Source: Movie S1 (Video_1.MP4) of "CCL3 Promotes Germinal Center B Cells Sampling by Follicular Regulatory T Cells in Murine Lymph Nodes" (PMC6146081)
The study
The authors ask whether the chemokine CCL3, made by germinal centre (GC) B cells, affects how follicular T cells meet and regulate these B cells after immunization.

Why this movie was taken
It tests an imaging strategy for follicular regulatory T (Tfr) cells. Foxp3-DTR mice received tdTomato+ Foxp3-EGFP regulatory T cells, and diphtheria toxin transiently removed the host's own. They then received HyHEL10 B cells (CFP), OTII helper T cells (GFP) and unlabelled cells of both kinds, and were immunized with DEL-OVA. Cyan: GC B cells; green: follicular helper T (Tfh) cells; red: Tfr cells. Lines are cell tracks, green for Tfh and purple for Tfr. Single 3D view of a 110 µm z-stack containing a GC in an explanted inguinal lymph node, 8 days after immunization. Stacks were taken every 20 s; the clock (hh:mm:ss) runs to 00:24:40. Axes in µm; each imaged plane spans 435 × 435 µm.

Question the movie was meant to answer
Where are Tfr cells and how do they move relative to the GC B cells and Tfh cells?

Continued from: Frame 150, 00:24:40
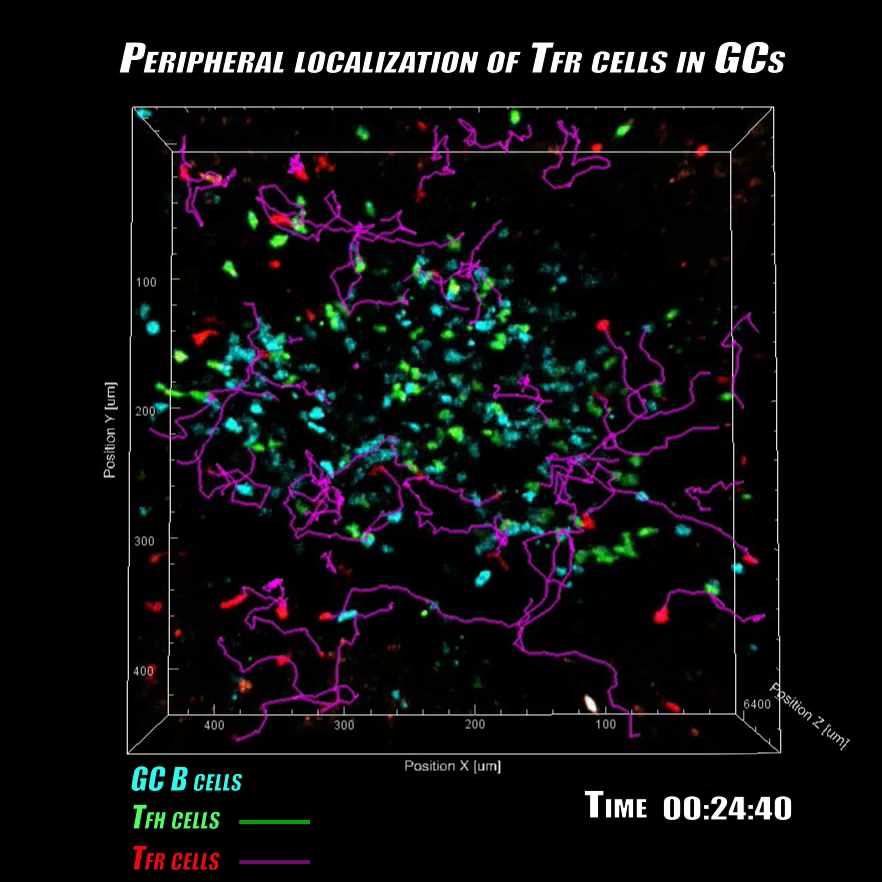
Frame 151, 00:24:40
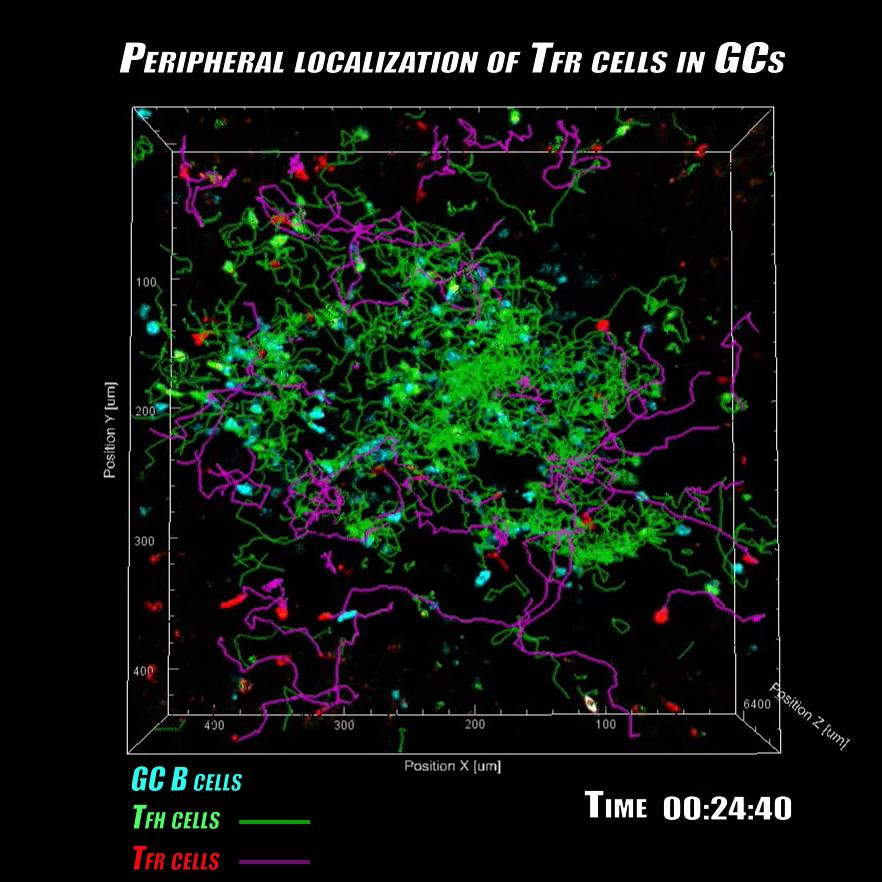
No time passes here: the Tfh paths are added to the same 25 minutes, showing how differently the two T-cell populations use the GC. Tfh cells travel mainly within it, weaving short, winding paths densest in the main cluster's core, with few paths in the tissue below. This suits helpers repeatedly scanning B cells, probably held by CXCL13–CXCR5 signalling. Tfr cells instead loop along the rim or run into the surroundings, and the core's small group of Tfr paths overlaps the edge of the densest Tfh tangle, so the few that enter reach tissue rich in Tfh cells.

Paths overlap most in the lower notch, along the upper layer and on the far flank, so these margins are likely meeting places, although crossing tracks need not mean simultaneous contact.

Tfh traffic is patchier than my opening "interspersed throughout" implied. The dense tangle could mark the light zone, where Tfh cells are known to concentrate, but no zone marker is present. Cell numbers also differ, so track density alone cannot measure preference, and CCL3 remains untested.

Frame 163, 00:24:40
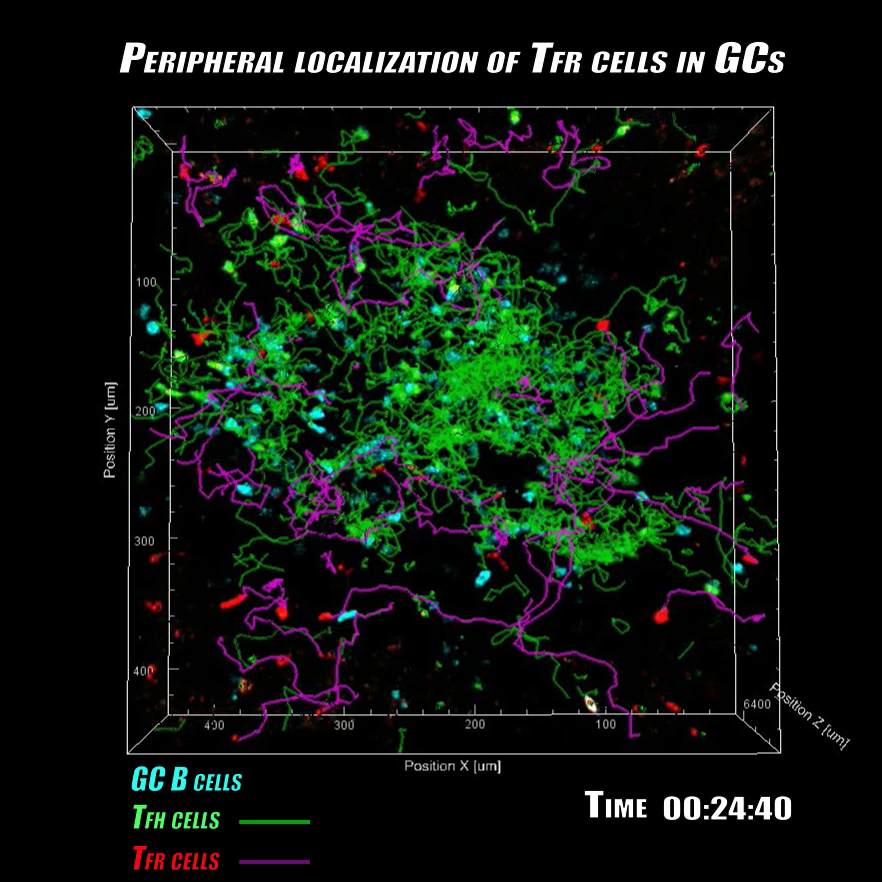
The cells do nothing new here: the clock stays at 00:24:40 and every Tfr, Tfh and B cell holds its place along with the finished tracks, so this stillness is a held final image and not arrest or adhesion.

The held tracks still support the same answer. Tfr cells mostly work around the GC, with paths along its rim, through the smaller lobe and into surrounding tissue, while Tfh paths fill the B-cell area. Tfr cells therefore probably meet B and Tfh cells mainly at the margins, with occasional visits inside. This is one GC on one day, and neither suppression nor CCL3 sensing is reported by these markers, so a role for CCL3 would need the same tracking around CCL3-deficient GC B cells.

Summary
In this germinal centre (GC), B cells compete for Tfh help while scarce Tfr cells, known from other work to restrain that exchange, circulate mostly at its edge. From 00:00:00 to 00:24:40 the CFP+ cluster kept its overall layout while cells moved within it. Tfr cells alternated between crawling, often at 8–19 µm/min, and holding beside B or Tfh cells for about one to over four minutes. Some changed neighbours, as one did between 00:06:20 and 00:08:40. Others entered the outer B-cell layer (by 00:13:20), travelled through the smaller lobe (00:19:00–00:24:40), came in along the far flank or left for surrounding tissue. A few dim ones used the main core: one crawled about 40 µm there in the first four minutes, and another lingered from about 00:15:00 to 00:20:00. The replay with Tfr tracks showed looping paths at the border, longer runs outside and one small group of paths in the core. Tfh tracks, added at the final time, filled the B-cell area. The rim therefore works as an exchange zone where few Tfr cells could meet many partners, although signalling and suppression were not visible.

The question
The movie answers the question clearly for location and partly for contact. Tfr cells are mainly at the GC border and just outside it, with limited, transient visits among B cells; 00:00:00, 00:13:20 and 00:23:40 show this untracked. In and around the GC, about 5–23% of Tfr signal but 27–51% of Tfh signal lay more than 20 µm inside the B-cell boundary, depending on how tightly that boundary is drawn. The Tfr tracks (14:20) run along the rim, through the smaller lobe and outward, with one small group in the main core. The final frame contrasts them with Tfh tracks crowding the GC interior. Human lymph nodes likewise hold most Tfr cells outside follicles and a few in GCs (PMC9250173). Tfr cells come close to both partners, mostly at margins, but the collapsed depth cannot prove contact; side views of another GC in this study show Tfr tracks that overlie it from above yet lie outside it in depth. Dim, deep cells may be missed, this is one GC, and CCL3's role is untested.

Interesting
1. Tfr cells use the smaller lobe more readily than the main cluster's interior, where Tfh tracks are densest: beyond 20 µm inside the boundary, Tfr signal per area is nearly twice as high in the lobe. The lobes may differ in zone or guidance cues. Confidence is moderate for the pattern and low for its cause. Test with light- and dark-zone and follicular dendritic cell markers, and density-corrected 3D tracks.

2. Tfr cells cross B-rich tissue in both directions, some without slowing, and a few reach the core. Peripheral enrichment may therefore reflect brief residence as well as limited entry. Confidence is moderate, since cells are lost in depth. Test by photoconverting rim Tfr cells and measuring entry, exit and dwell times, including around CCL3-deficient B cells.

3. Tfr cells loop locally in the lower notch, but some share long routes below the GC: one followed another's path within about 10 µm, about 5 min behind it. Stroma could guide the routes, and partners could hold cells at the notch. Confidence is low, because projection superimposes paths. Test by imaging labelled stroma, blocking integrins and comparing tracks with randomized paths. Calcium reporters could show whether the holds involve signalling.

